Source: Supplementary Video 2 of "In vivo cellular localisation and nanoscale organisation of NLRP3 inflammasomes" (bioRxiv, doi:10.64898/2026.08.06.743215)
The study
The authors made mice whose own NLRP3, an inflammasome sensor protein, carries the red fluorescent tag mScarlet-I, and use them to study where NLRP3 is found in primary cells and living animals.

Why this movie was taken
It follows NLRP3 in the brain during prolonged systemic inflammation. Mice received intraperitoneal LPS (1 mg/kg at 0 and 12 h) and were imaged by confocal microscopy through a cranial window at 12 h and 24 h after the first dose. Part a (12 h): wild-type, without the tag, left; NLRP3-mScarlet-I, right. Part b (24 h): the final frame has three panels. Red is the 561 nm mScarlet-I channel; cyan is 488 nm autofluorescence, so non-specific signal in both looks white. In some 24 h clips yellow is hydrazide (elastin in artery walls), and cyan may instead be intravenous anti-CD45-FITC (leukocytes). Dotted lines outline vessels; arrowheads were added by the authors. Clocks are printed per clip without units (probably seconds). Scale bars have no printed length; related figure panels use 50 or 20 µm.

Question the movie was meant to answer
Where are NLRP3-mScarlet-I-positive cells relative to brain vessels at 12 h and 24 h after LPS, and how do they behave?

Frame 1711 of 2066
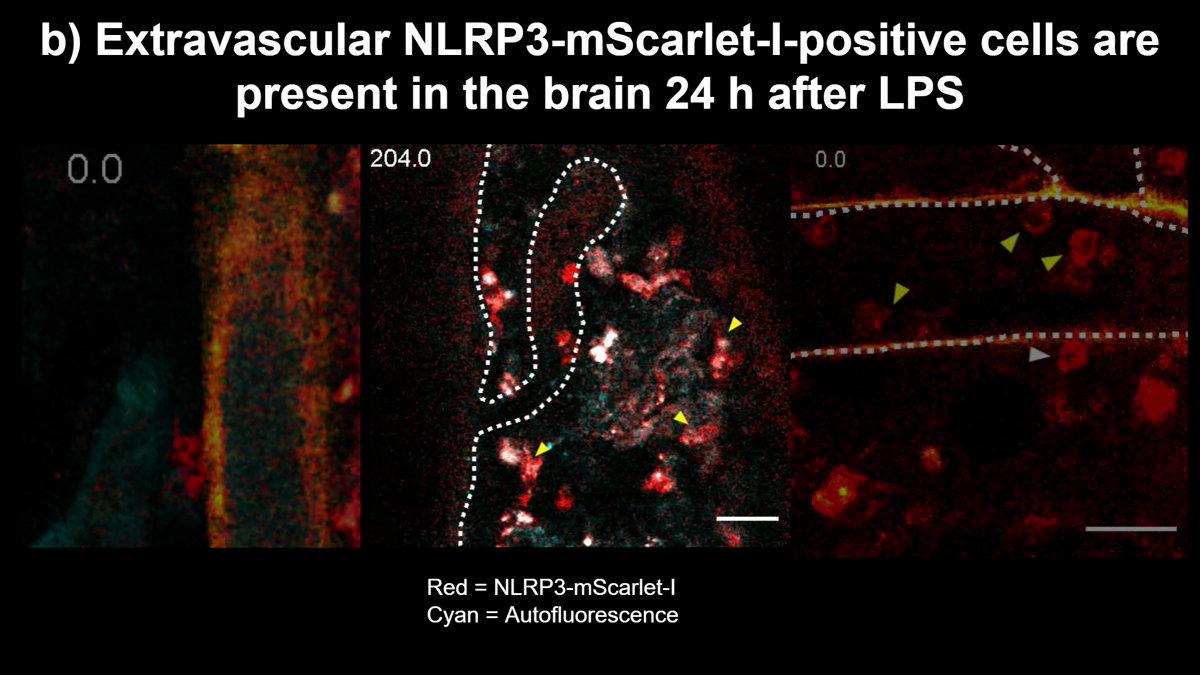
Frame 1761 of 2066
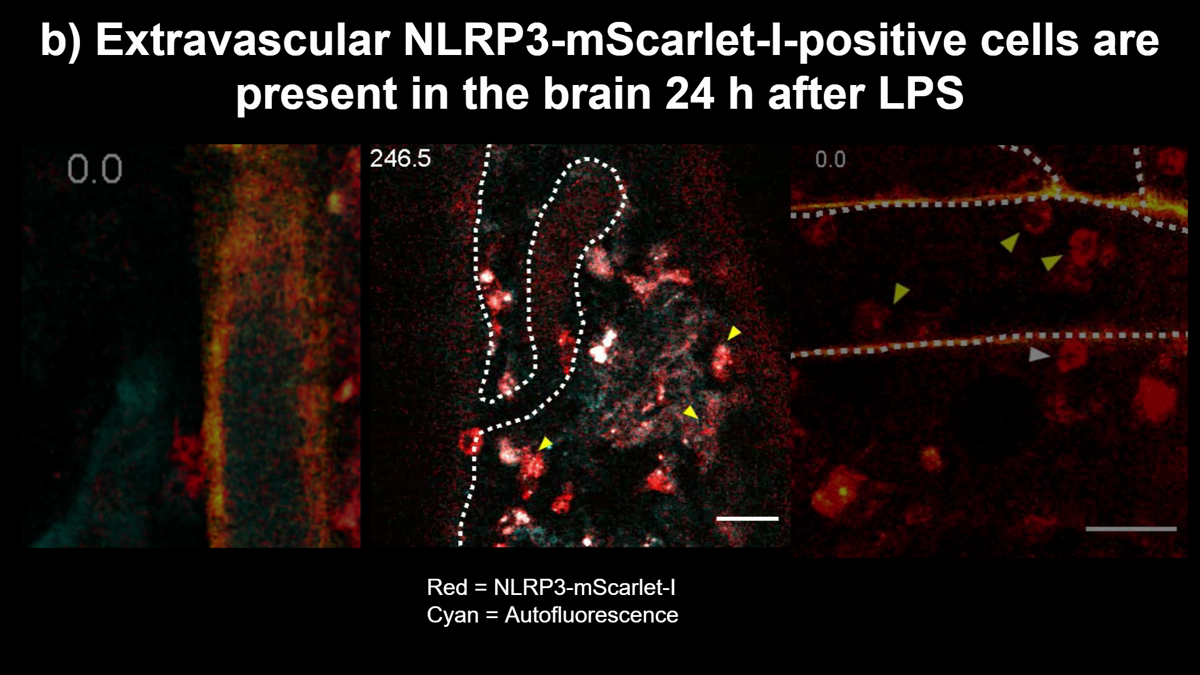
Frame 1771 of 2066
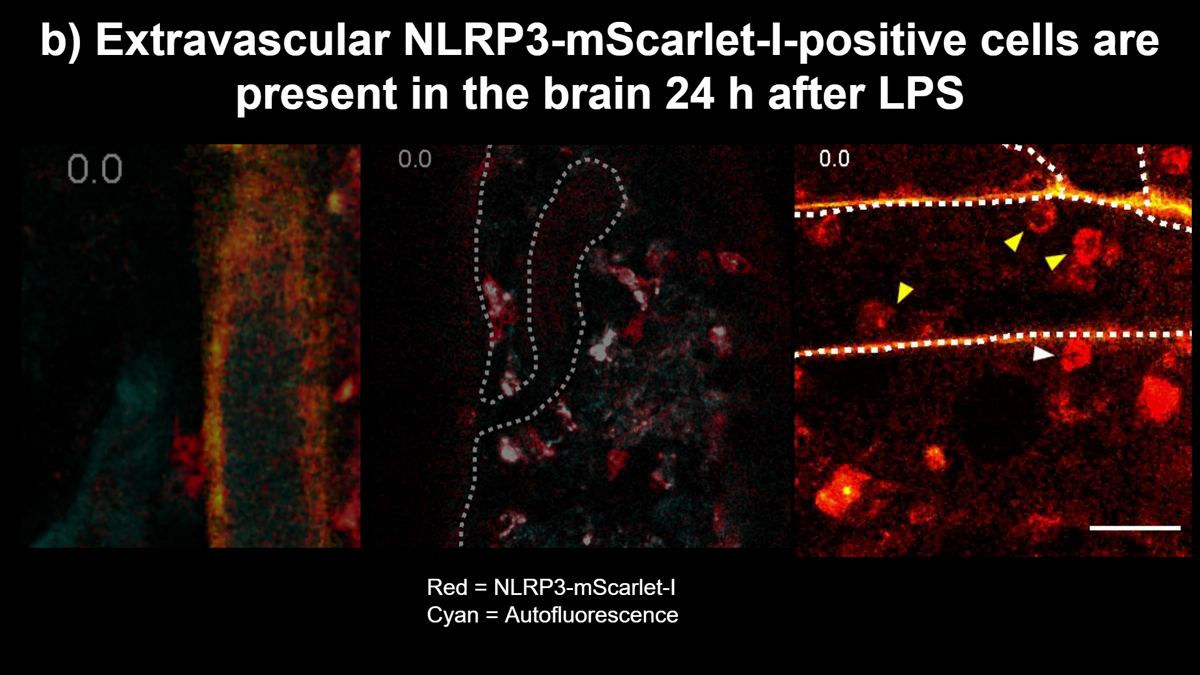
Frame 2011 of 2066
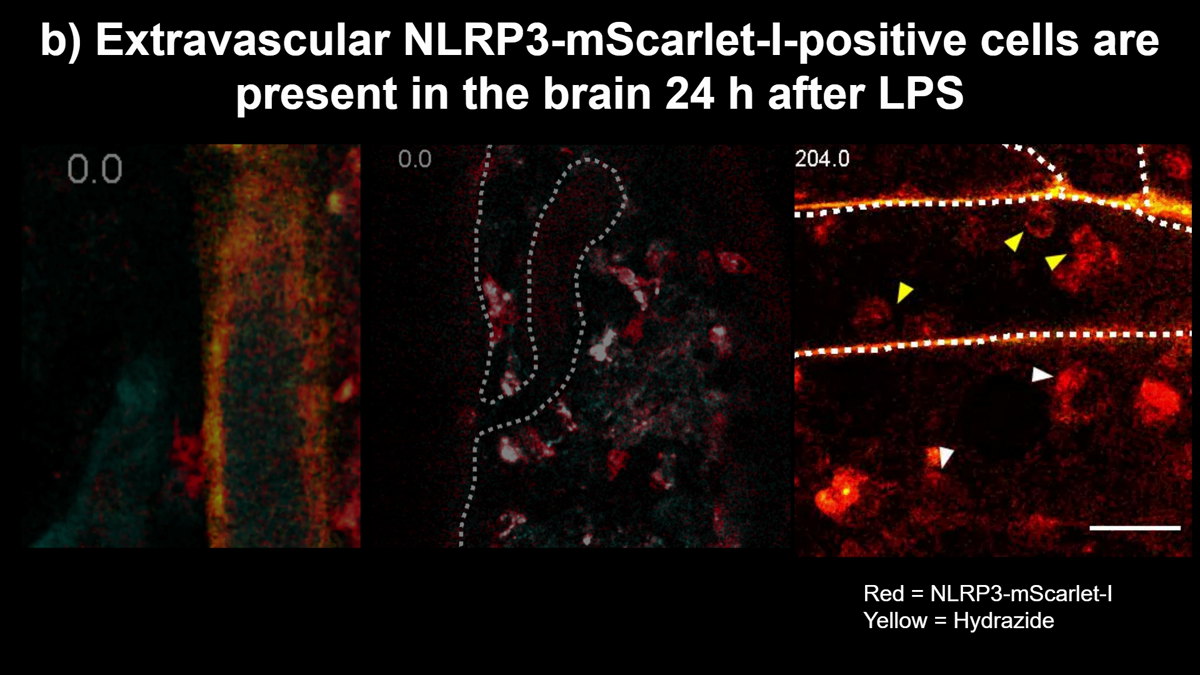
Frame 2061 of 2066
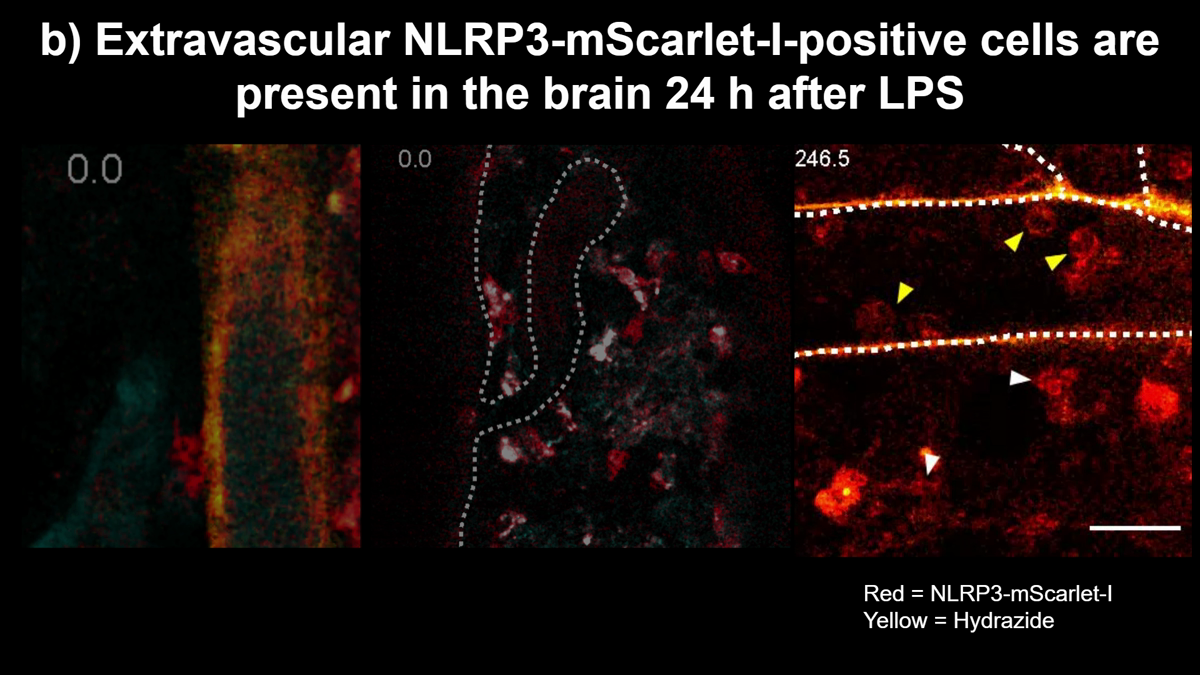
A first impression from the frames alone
NLRP3-positive leukocytes stay held for a whole clip inside an elastin-walled, probably arterial, vessel, one apparently away from the wall. Seen: three marked cells and some unmarked neighbours keep their places from 0.0 to 246.5 between walls bright for hydrazide. The innermost has a fainter mass beside and below it and lies about a cell width from the outlined wall. Known: leukocytes usually adhere in venules, and brain and other arterioles support little adhesion. Inference: prolonged LPS may make arterial endothelium adhesive, or the inner group may be a small leukocyte or platelet-leukocyte aggregate anchored above or below the plane. The background asks where cells sit relative to vessels, but does not predict arterial arrest.

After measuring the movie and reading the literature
White cells held inside a probable brain artery
A day after bacterial toxin was first given, five NLRP3-bearing cells stayed in place for four minutes inside one brain surface vessel whose wall carries an artery dye, but a single image slice cannot show what holds them or whether the artery lining has become sticky.

Leukocytes usually stick in venules, so cells held in a brain artery during systemic inflammation would matter. The first reader saw this in the last 24 h clip of Supplementary Video 2.

What could not be tested comes first. There is no smooth-muscle label, flow direction, z-stack, leukocyte or platelet label, or untreated hydrazide comparison for this field. My flow test was uninformative, and the only other hydrazide vessel is too small and bright to count cells in: synthetic cells placed there were missed. The claim therefore rests on one vessel.

In that vessel the observation holds. Five of five measured cells, three marked and two unmarked, shifted by no more than about 1 µm and were present in 29 of 29 images. Nearby extravascular cells travelled, so the movie is not frozen. Some results weaken this: a second moving-cell box still correlated at 0.58-0.72, the mass below the inner ring is less rigid, and all held cells dim, the dim cell most.

One correction: two marked cells, not one, look detached. The inner ring lies about 6-8 µm from the hydrazide line and the dim cell about 5.6 µm. I infer attachment to roof or floor outside the slice. The slice is oblique near the inner ring, but near-perpendicular near the dim cell, which counts against this.

Is it an artery? Hydrazide lines both walls, the paper uses it for elastin in artery walls, and a CD45-rich neighbour vessel in the other clip is unlabelled. Against, staining weakens at the lower right and is weak along the outlined side branches. An artery is likely, not proven. Stasis, overlying perivascular cells and an aggregate remain open.

The authors knew of these cells: yellow arrowheads mark them and white ones mark migrants. Their text reports arrest at 12 h and less adhesion at 24 h, without vessel type; this field is not in Figure 8, and Supplementary Figure 11 has no hydrazide. Arterial arrest is neither claimed nor counted.

The nearest known result is firm leukocyte adhesion in muscle arterioles after cigarette smoke (PMC5733535); pial arterioles after trauma showed no significant interaction (PMC3610295). What is left as new is a single example in a probable brain artery after LPS. Causation by LPS, mechanism and generality are untested. Z-stacks of this field, and counts in hydrazide-positive and negative vessels with and without LPS, would decide.

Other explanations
1. Hydrazide-positive vein or other vessel (about 15%). For: no vein in the field, no flow direction, no cross-bands like those in the other clip, weak staining of branch outlines and lower right wall. Against: continuous hydrazide on both walls; none on the CD45-rich neighbour in the other clip.
2. Perivascular or subarachnoid cells lying over the vessel and bleeding into the slice (about 15%). For: extravascular NLRP3 cells are abundant at 24 h; two cells touch no wall in plane. Against: c1 and c2 are sharp rings in the plane where both walls are cut, and do not migrate as the marked extravascular cells do.
3. Stasis or clot, cells resting without adhesion (about 15%). For: flow not demonstrated; transient events in 23 images in about 44,000 px of lumen v 9 in about 19,000 px of tissue, the same per area. Against: one bright streak in one image, weak.
4. A small leukocyte or platelet-leukocyte aggregate (c2 only; compatible with arterial arrest). For: ring, bud and lower mass stay together. Untested: no platelet label; the mass changes shape.
5. Repeated frames, drift or bleaching as the cause: rejected for position; fading or focus change does affect brightness.

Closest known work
Nearest: PMC5733535 (opened): leukocytes adherent (stationary >=30 s) in 20-40 µm cremasteric arterioles after cigarette smoke, partly CXCR6-dependent. Same: firm arteriolar adhesion in inflammation, similar calibre. Differs: muscle, smoke, counted and controlled.
PMC3610295 (opened): mouse pial vessels after brain injury; adhesion in venules, no significant interaction in arterioles. Same vessels; different stimulus, contrary result.
PMC11526934 (opened): pial arteries and veins after stroke; adhesion reported in veins.
PMC7098135 (opened): repeated systemic LPS brings leukocytes to brain vessels; fixed tissue, cannot tell inside from beside the vessel.
PMC8395146 (opened): pial arteriole spasm and capillary leukocyte plugging after haemorrhage.
PMC13622649 (opened, only 2,635 characters available): leptomeningeal leukocyte adhesion after antibody; vessel type not given there.
Left as new: one example of apparent firm holding in a probable brain artery after systemic LPS.

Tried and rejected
Flow from transient objects: as frequent per area in tissue as in lumen, uninformative. Held cells in the other hydrazide vessel: first threshold swamped by hydrazide; repeated with unmixing and inserted synthetic cells, which were not recovered, so no negative can be claimed. Correlation as a stand-alone proof of holding: second moving-cell box still gave 0.58-0.72, so holding rests on small template shifts, presence in 29/29 images and the overlay together. 6 h CD45 correlations: mixed, hand-placed boxes. Hydrazide along side branches: weak, but possibly out of plane and masked by dotted lines. Automatic diameters of c1 and c4: too small from masking, not used.

